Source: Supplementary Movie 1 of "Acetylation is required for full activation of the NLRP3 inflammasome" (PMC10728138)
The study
The authors ask whether acetylation of NLRP3, a protein that forms an inflammasome complex in response to danger signals, has a role in its activation. They use biochemistry, mutant mice and live imaging of cells carrying GFP-tagged NLRP3, either wild type or with lysine 24 changed to arginine (K24R).

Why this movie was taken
It is the empty-vector member of a set of three; the other two show wild-type and K24R NLRP3-GFP. COS-7 cells were transfected with the GFP vector alone, so green is GFP not fused to NLRP3. About 36 h after transfection the cells were reseeded overnight, then given nigericin (10 μM), a pore-forming toxin used to trigger the inflammasome; imaging began immediately. Single green panel, ZEISS Axio Observer 7, 37 °C, 5% CO2. One image every 5 min for 2 h (25 frames; printed clock 0 to 120 min). Field about 150 × 140 µm; scale bar 20 µm.

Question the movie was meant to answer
How is GFP alone distributed in the cells, and does its distribution change during 2 h of nigericin?

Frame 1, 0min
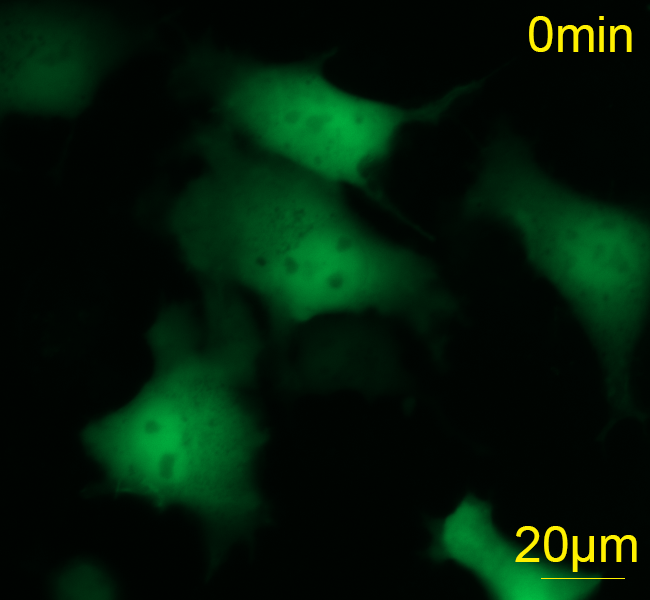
These COS-7 cells, fibroblast-like monkey kidney cells, are making GFP that has no NLRP3 attached. GFP alone is about 27 kDa, small enough to pass through nuclear pores, and has no known membrane-binding or self-assembly domain, so it should report only the space open to a soluble protein. Nigericin, strictly a K⁺/H⁺ exchanging ionophore, lowers cell potassium and, in other work, disturbs the trans-Golgi and endosomes, where NLRP3 is recruited and clusters. COS-7 cells are not macrophages and are generally thought to lack most inflammasome machinery, so the set tests where the tagged protein goes. This member asks whether GFP or the stressed cell could produce clusters without NLRP3.

At the start of imaging, GFP fills cytoplasm and nucleus, reaching into thin processes, with no bright puncta. The nucleus is the brightest region in several cells, partly because the cell is thickest there in widefield. The few sharp dark bodies within it are probably nucleoli, whose dense contents exclude much of the GFP. Smaller dark spots beside the nucleus are probably vesicles or other organelles that GFP cannot enter. Brightness differs between cells, as expected from uneven transfection. The cells are spread and attached, with no obvious rounding or GFP leakage.

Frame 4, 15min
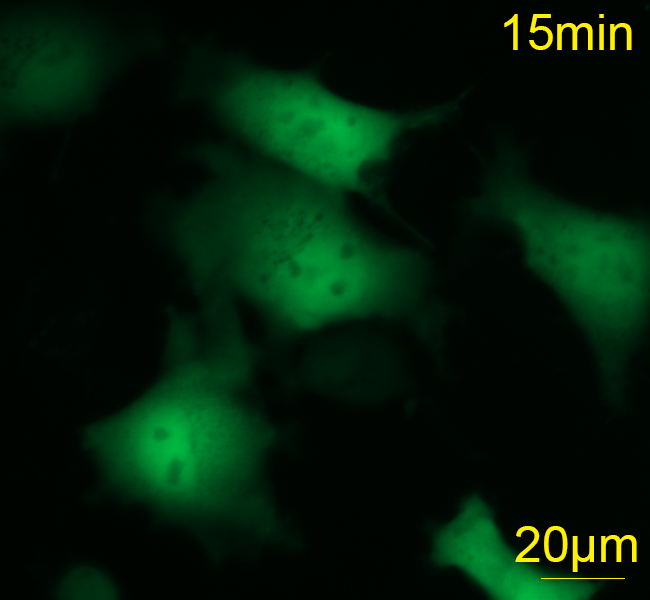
Fifteen minutes into nigericin, GFP is still a soluble protein spread through cytoplasm and nucleus, with no bright puncta and no perinuclear concentration beyond the thick nuclear region. So far, neither GFP nor the stressed cell produces clusters without NLRP3.

The organelles may be starting to respond. In the central cell, the GFP-excluding spots beside the nucleus become more numerous and distinct by 5 to 10 min and remain so at 15 min; similar spots are clearer in the cell to its right. Nigericin exchanges K⁺ for H⁺ across acidic membranes, and in other work this swells Golgi and endosomal compartments, so these are probably enlarging vesicles. Without an organelle marker that is a guess, and a focus shift, suggested by the softening of fine edge processes, could also reveal them.

The lower-left cell narrows one lobe while extending its opposite edge, ordinary motility that suggests a working cytoskeleton. The cells retain their GFP, arguing against gross membrane rupture.

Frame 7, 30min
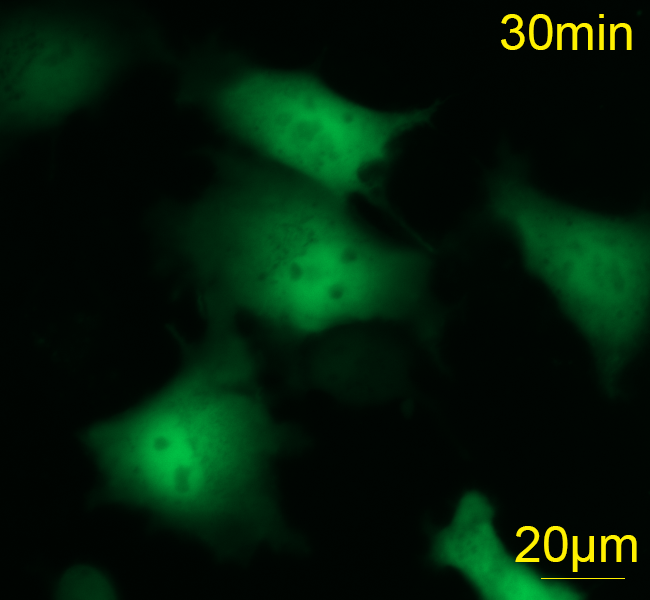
Thirty minutes into nigericin, GFP remains a soluble, diffuse protein in cytoplasm and nucleus, with no lasting bright puncta, so half an hour of ionophore stress has not produced clusters without NLRP3.

The cells are mainly remodelling their edges. The lower-left cell withdraws its upper-left lobe, leaving a thin strand that is probably a retraction fibre still stuck to the substrate, while a faint lamella spreads from its opposite side. The uppermost cell shortens its right-hand process by roughly 9 µm. Retraction paired with spreading fits ordinary actomyosin-driven motility. Ionic stress could add to the retraction, but without an untreated control the two cannot be separated, and the cell bodies are not rounding or losing GFP.

The earlier suggestion of enlarging vesicles now looks weaker: the central cell's GFP-excluding spots shift between frames and are finer and fainter by 30 min, so organelle movement or focus may explain much of their change.

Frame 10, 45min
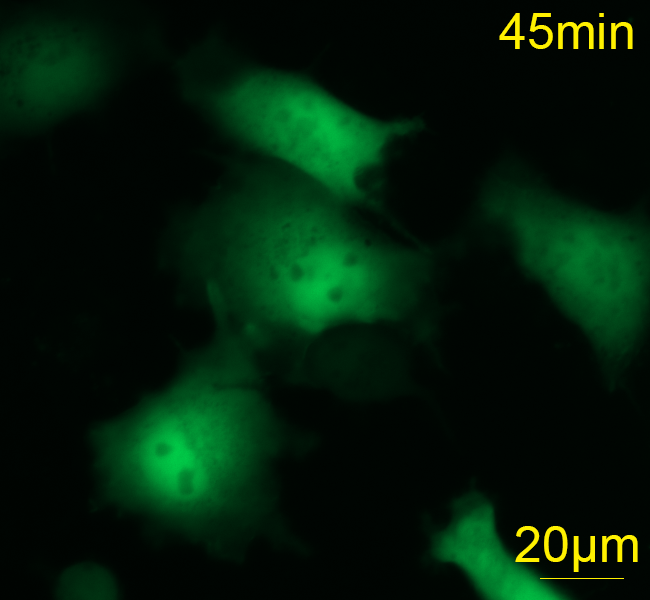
At 45 min of nigericin, GFP still behaves as a freely soluble protein, filling nucleus and cytoplasm with no intracellular puncta. Its balance does shift: in the central and lower-left cells the nuclear region is about 20% brighter than at the start, while the cytoplasm beside it has gained only 6 to 10%. In widefield the likeliest cause is cells thickening around the nucleus, though slow nuclear accumulation would look similar. The one small, faint bright spot, between these two cells, sits at a cell margin, so it is more likely locally thicker cytoplasm than a GFP cluster.

The lower-left cell's broad lobe toward the central cell narrows into a finger-like process over the last 10 min, so this is probably mostly retraction around a remaining stalk. The uppermost cell's right-hand process keeps shortening and swings inward, its tip moving about 7 µm. Near 40 min a faint lamella, probably the right-hand cell's, reaches the central cell. Cells that protrude and retract are still mechanically active.

The central cell's GFP-excluding spots stay about as faint as at 30 min. One new dark spot appears past the opposite side of its nucleus at 45 min; the nucleoli stay similarly sharp, so it is probably a moving organelle, and general vesicle swelling gains no support here.

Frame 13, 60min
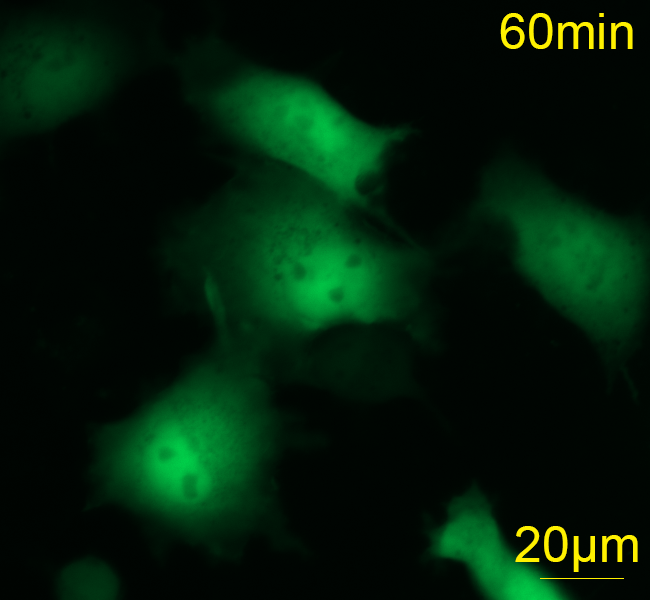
At one hour of nigericin, GFP is still a freely soluble protein in cytoplasm and nucleus, with no intracellular puncta. The faint spot at the cell margin in the 45 min note dims instead of growing, which fits transiently thicker cytoplasm better than a lasting aggregate.

The cells withdraw some edges while spreading others. The right-hand cell's lower tail thins to fine strands, probably retraction fibres still stuck to the substrate, and the uppermost cell's process loses about another 2 µm. Between the right-hand and central cells the thin lamella widens by about a third, so the two now share a broad, faint zone of contact or overlap. The lower-left cell's lobe toward the central cell thins, leaving the finger-like process as a spindle on a dim neck, as expected of a retraction remnant. The cells stay spread and keep their GFP.

In the central cell, the GFP-excluding spot across the nucleus persists and moves 2–3 µm toward it, without obvious enlargement. It is probably a moving organelle. The spots on the other side vary between coarse and fine, so progressive vesicle swelling remains unproven.

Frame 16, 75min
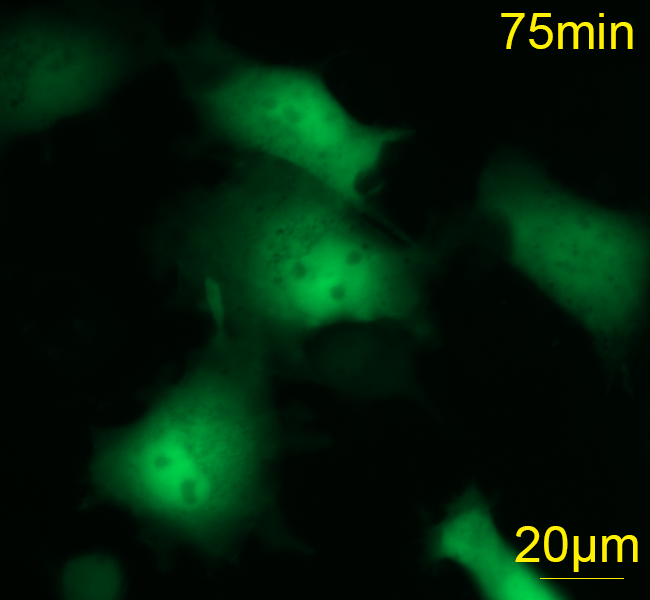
At 75 min of nigericin, GFP is still a soluble protein filling cytoplasm and nucleus, with no puncta, so longer ionophore stress has still not produced clusters without NLRP3. The central and lower-left cells' nuclear regions stay brighter relative to cytoplasm than at the start, by roughly a tenth, a modest shift that thickening around the nucleus could cause.

The central cell's GFP-excluding organelles become slightly more distinct by 70 to 75 min, with small spots beside the nucleus, across from it and, at 75 min, one out in the thinner cytoplasm. Individual spots stay roughly 1 to 2 µm wide, so this looks more like vesicles moving or becoming more numerous than steady swelling. Nucleolar sharpness hardly changes, which makes focus a weaker explanation without excluding it.

The lower-left cell's nucleus moves about 2 µm away from the central cell and turns by about 6°, continuing a drift of about 8 µm and a turn of over 20° since the start. Its two nucleoli keep a nearly constant spacing, so the nucleus rotates as a unit, probably driven by cytoskeletal forces. The finger-like process becomes blunter and slightly shorter, favouring a retraction remnant over an advancing protrusion. The right-hand cell's retraction strands fade further, but the cell bodies stay spread and keep their GFP.

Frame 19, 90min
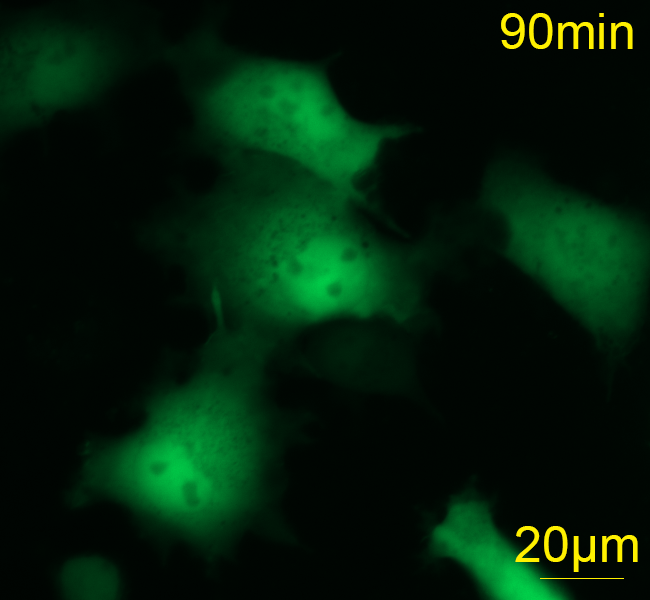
At 90 min of nigericin, GFP is still soluble in cytoplasm and nucleus, with no puncta, so the case that neither GFP nor the stressed cell makes clusters without NLRP3 now covers an hour and a half.

The central cell's GFP-excluding organelles gather into a coarser, darker group beside the nucleus by 85 to 90 min, and the spot across from it also darkens. Its nucleoli do not sharpen in step, so a simple focus change explains this poorly. Ionophore-swollen endosomes or Golgi-derived vesicles remain plausible, but so does clustering of existing vesicles.

The cells still move. The lower-left cell pushes its margin outward by roughly 3 to 4 µm, away from the central cell, doubling the area of that thin lamella, and spreads a second faint lamella beside its lobe toward the central cell. Its nucleus turns by about another 10°. The finger-like process thins to a narrow spindle, strengthening the retraction-remnant reading. The central cell's thin outer lamella spreads slightly until 85 min, then begins to draw back, and the uppermost cell's process lengthens by about 2 µm, so its earlier shortening was not one-way collapse. GFP is retained throughout.

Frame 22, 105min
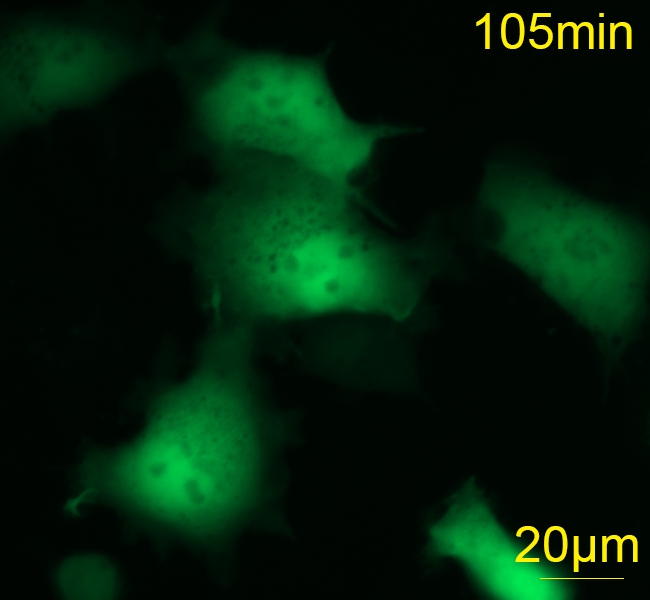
At 105 min, the central cell's GFP-excluding organelles become more numerous and distinct, spreading from the group beside the nucleus into a broad crescent by 100 to 105 min. Each remains about 1 to 2 µm wide, so the cell seems to show more vesicles rather than a few swelling steadily. Similar spots emerge beside the uppermost cell's nucleus, and a few stand out along the right-hand cell's edge; the upper-left cell has had such spots since the start. A response in several cells fits nigericin disturbing endosomes or Golgi: in HeLa cells it raises perinuclear vesicles of 0.5 to 2 µm as the trans-Golgi disperses (PMC9402428). Focus could still contribute, but the central cell's nucleoli do not sharpen, which argues against it as the main cause.

GFP itself stays soluble in nucleus and cytoplasm, without intracellular puncta. The bright hook at the lower-left cell's outer margin forms within the thin lamella that spread there by 90 min, so it is probably membrane folding or ruffling around cytoplasm, not a GFP cluster. The lamella keeps its area, so the fold is local and not a general withdrawal. The lower-left cell's second lamella, beside its lobe toward the central cell, holds or spreads slightly. The central cell's thin lamella withdraws by a few micrometres, while the cell bodies stay spread and keep their GFP.

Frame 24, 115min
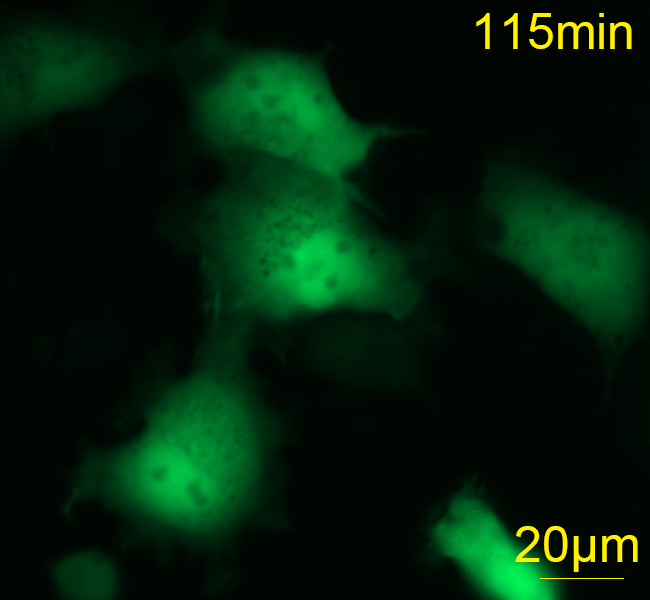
At 115 min, GFP still behaves as a freely soluble protein in nucleus and cytoplasm, with no intracellular puncta. The bright hook at the lower-left cell's outer margin thins and dims to about half over 10 min while the lamella around it stays spread, supporting transient membrane folding over a GFP cluster.

The central cell's GFP-excluding organelles hold the higher number reached at 105 min, with little change in size, so the increase has levelled off and does not continue as steady swelling. Their rearrangement fits trafficking vesicles, with focus still contributing. One spot across the nucleus shifts about 1.5 µm outward while the nucleoli drift slightly the other way, so that organelle moves independently of the nucleus, probably along the cytoskeleton.

The central cell's thin outer lamella keeps withdrawing, losing about a fifth of its area. The bright cell at the field's lower edge reshapes the thin, ruffled lamella at its pointed end but keeps its tip within 1 to 2 µm of its earlier place, so it is ruffling and not retracting. The lower-left cell's lobe toward the central cell narrows slightly without losing brightness. The cell bodies stay spread and retain GFP.

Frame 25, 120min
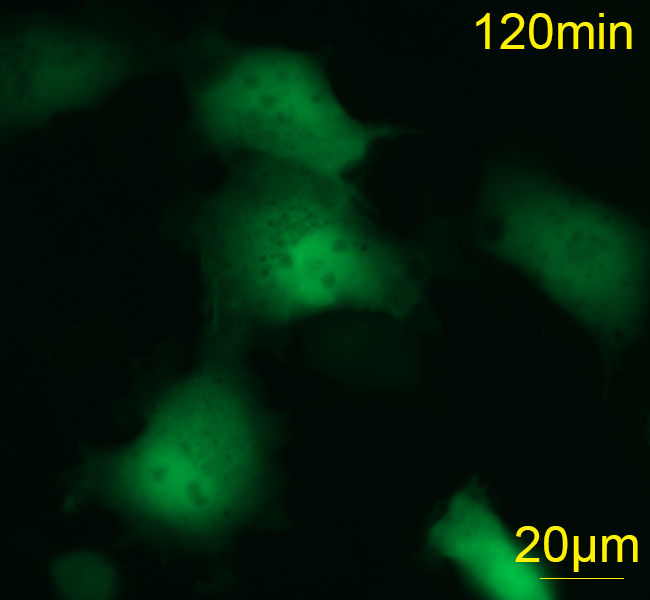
At two hours of nigericin, GFP remains a soluble protein in nucleus and cytoplasm, without intracellular puncta. Most cells lose roughly a quarter of their signal together in this last step, while nuclear-to-cytoplasmic contrast and cell outlines hold and the cell-free background brightens. A change in illumination, exposure or display is therefore likelier than simultaneous leakage. Cytosolic acidification by nigericin could also quench GFP, but a gradual fall would be expected, and the lower-left cell's signal had instead risen by about 30% from 0 to 115 min.

The central cell's GFP-excluding organelles stay numerous, and some in the crescent look coarser. The spot across the nucleus moves about 2 µm back inward, reversing its earlier outward step and exceeding the nucleoli's drift, which fits back-and-forth transport. The lower-left cell's finer spots blur while a few coarser ones near its nucleus stand out, so focus still limits any claim of swelling.

Across the movie, cells remain spread and motile, and neither GFP nor the stressed cell produces visible clusters without NLRP3. Clusters in the companion movies would therefore need the NLRP3 part of the fusion; this control cannot address acetylation or whether such clusters are active inflammasomes.

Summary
Unfused GFP behaves as a small soluble protein: it fills the cytoplasm and enters the nucleus, leaving dark only the compartments it cannot enter, probably nucleoli and cytoplasmic vesicles. From 0 to 120 min of nigericin it forms no lasting puncta inside the cells. In the central cell, GFP-excluding spots beside the nucleus fluctuate early, become somewhat more distinct from about 70 min, and roughly double in number of dark, well-defined spots between 30 and 105 min, forming a broad crescent that persists to 120 min. Its nucleoli do not sharpen meanwhile, so focus alone explains this poorly. These may be endosomes or Golgi-derived vesicles responding to K⁺/H⁺ exchange, but the movie has no organelle marker.

The cells stay motile. The uppermost cell shortens its right-hand process by about 20 µm between 0 and 75 min, then re-extends it by about 2 µm. The lower-left cell withdraws a lobe by 30 min and spreads new thin lamellae after 75 min, while its nucleus drifts about 10 µm and turns by about 40°. From about 40 min a faint lamella joins the right-hand and central cells. Brief bright features at cell margins look like folds or retraction remnants. Cell bodies remain spread and hold their GFP; the shared dimming at 120 min comes with a brighter background and is probably an illumination, exposure or display change.

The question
The movie answers clearly at this resolution: GFP alone is diffuse in nucleus and cytoplasm, and two hours of nigericin does not redistribute it into clusters. The 0, 30, 75, 105 and 120 min frames all show this. The only change in its distribution is a modest, partly reversible rise of nuclear over cytoplasmic signal in two cells. The bright hook at the lower-left cell's margin at 105 min has faded by 120 min and is not an intracellular cluster.

Three limits remain. Widefield imaging could miss very small or dim clusters, few cells are in view, and no untreated cells or potassium readout confirm how strongly nigericin acted. As a control, it argues that clusters in the companion movies require NLRP3: there the wild-type fusion is kept out of the nucleus and gathers into a bright mass beside it by about 30 min, unlike anything seen here. This movie says nothing about acetylation, K24 or inflammasome activity.

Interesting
First, GFP-excluding vesicles become more numerous, most clearly in the central cell by 105 to 120 min and also in the uppermost cell. Similar dark vesicles become more prominent in the K24R companion movie under the same treatment, so this is probably a response of the cell and not of GFP. Nigericin may be swelling or redistributing the endosomes or Golgi membranes to which NLRP3 is recruited in other work; in HeLa cells it produces perinuclear vesicles of 0.5 to 2 µm as the trans-Golgi disperses (PMC9402428), and it enlarges early endosomes (PMC9810532). Confidence is moderate to high that the spots change, low on which organelle they are. Endosome and trans-Golgi markers, confocal stacks and vehicle-treated cells would test it.

Second, the central and lower-left cells' nuclear regions brighten by 20 to 30% over the first 75 min while the cytoplasm beside them changes less. The ratio of nuclear to cytoplasmic signal rises from about 1.9 to 2.1 in the central cell and 1.7 to 1.9 in the lower-left cell, and is back near its starting value by 105 min in both. The perinuclear region may thicken as edges withdraw, vesicles may displace cytosol, or GFP may enter the nucleus more. Confidence is moderate for the change, low for the cause. A co-expressed inert volume marker and confocal nuclear-to-cytoplasmic ratios would separate these.

Third, cells keep protruding, retracting and retaining GFP for two hours, suggesting that nigericin without reconstituted inflammasome components does not quickly rupture COS-7 cells. Confidence is high for retention in these cells, low for the explanation. Potassium measurements, membrane-impermeant dye and reconstitution with inflammasome components and gasdermin D would test it.

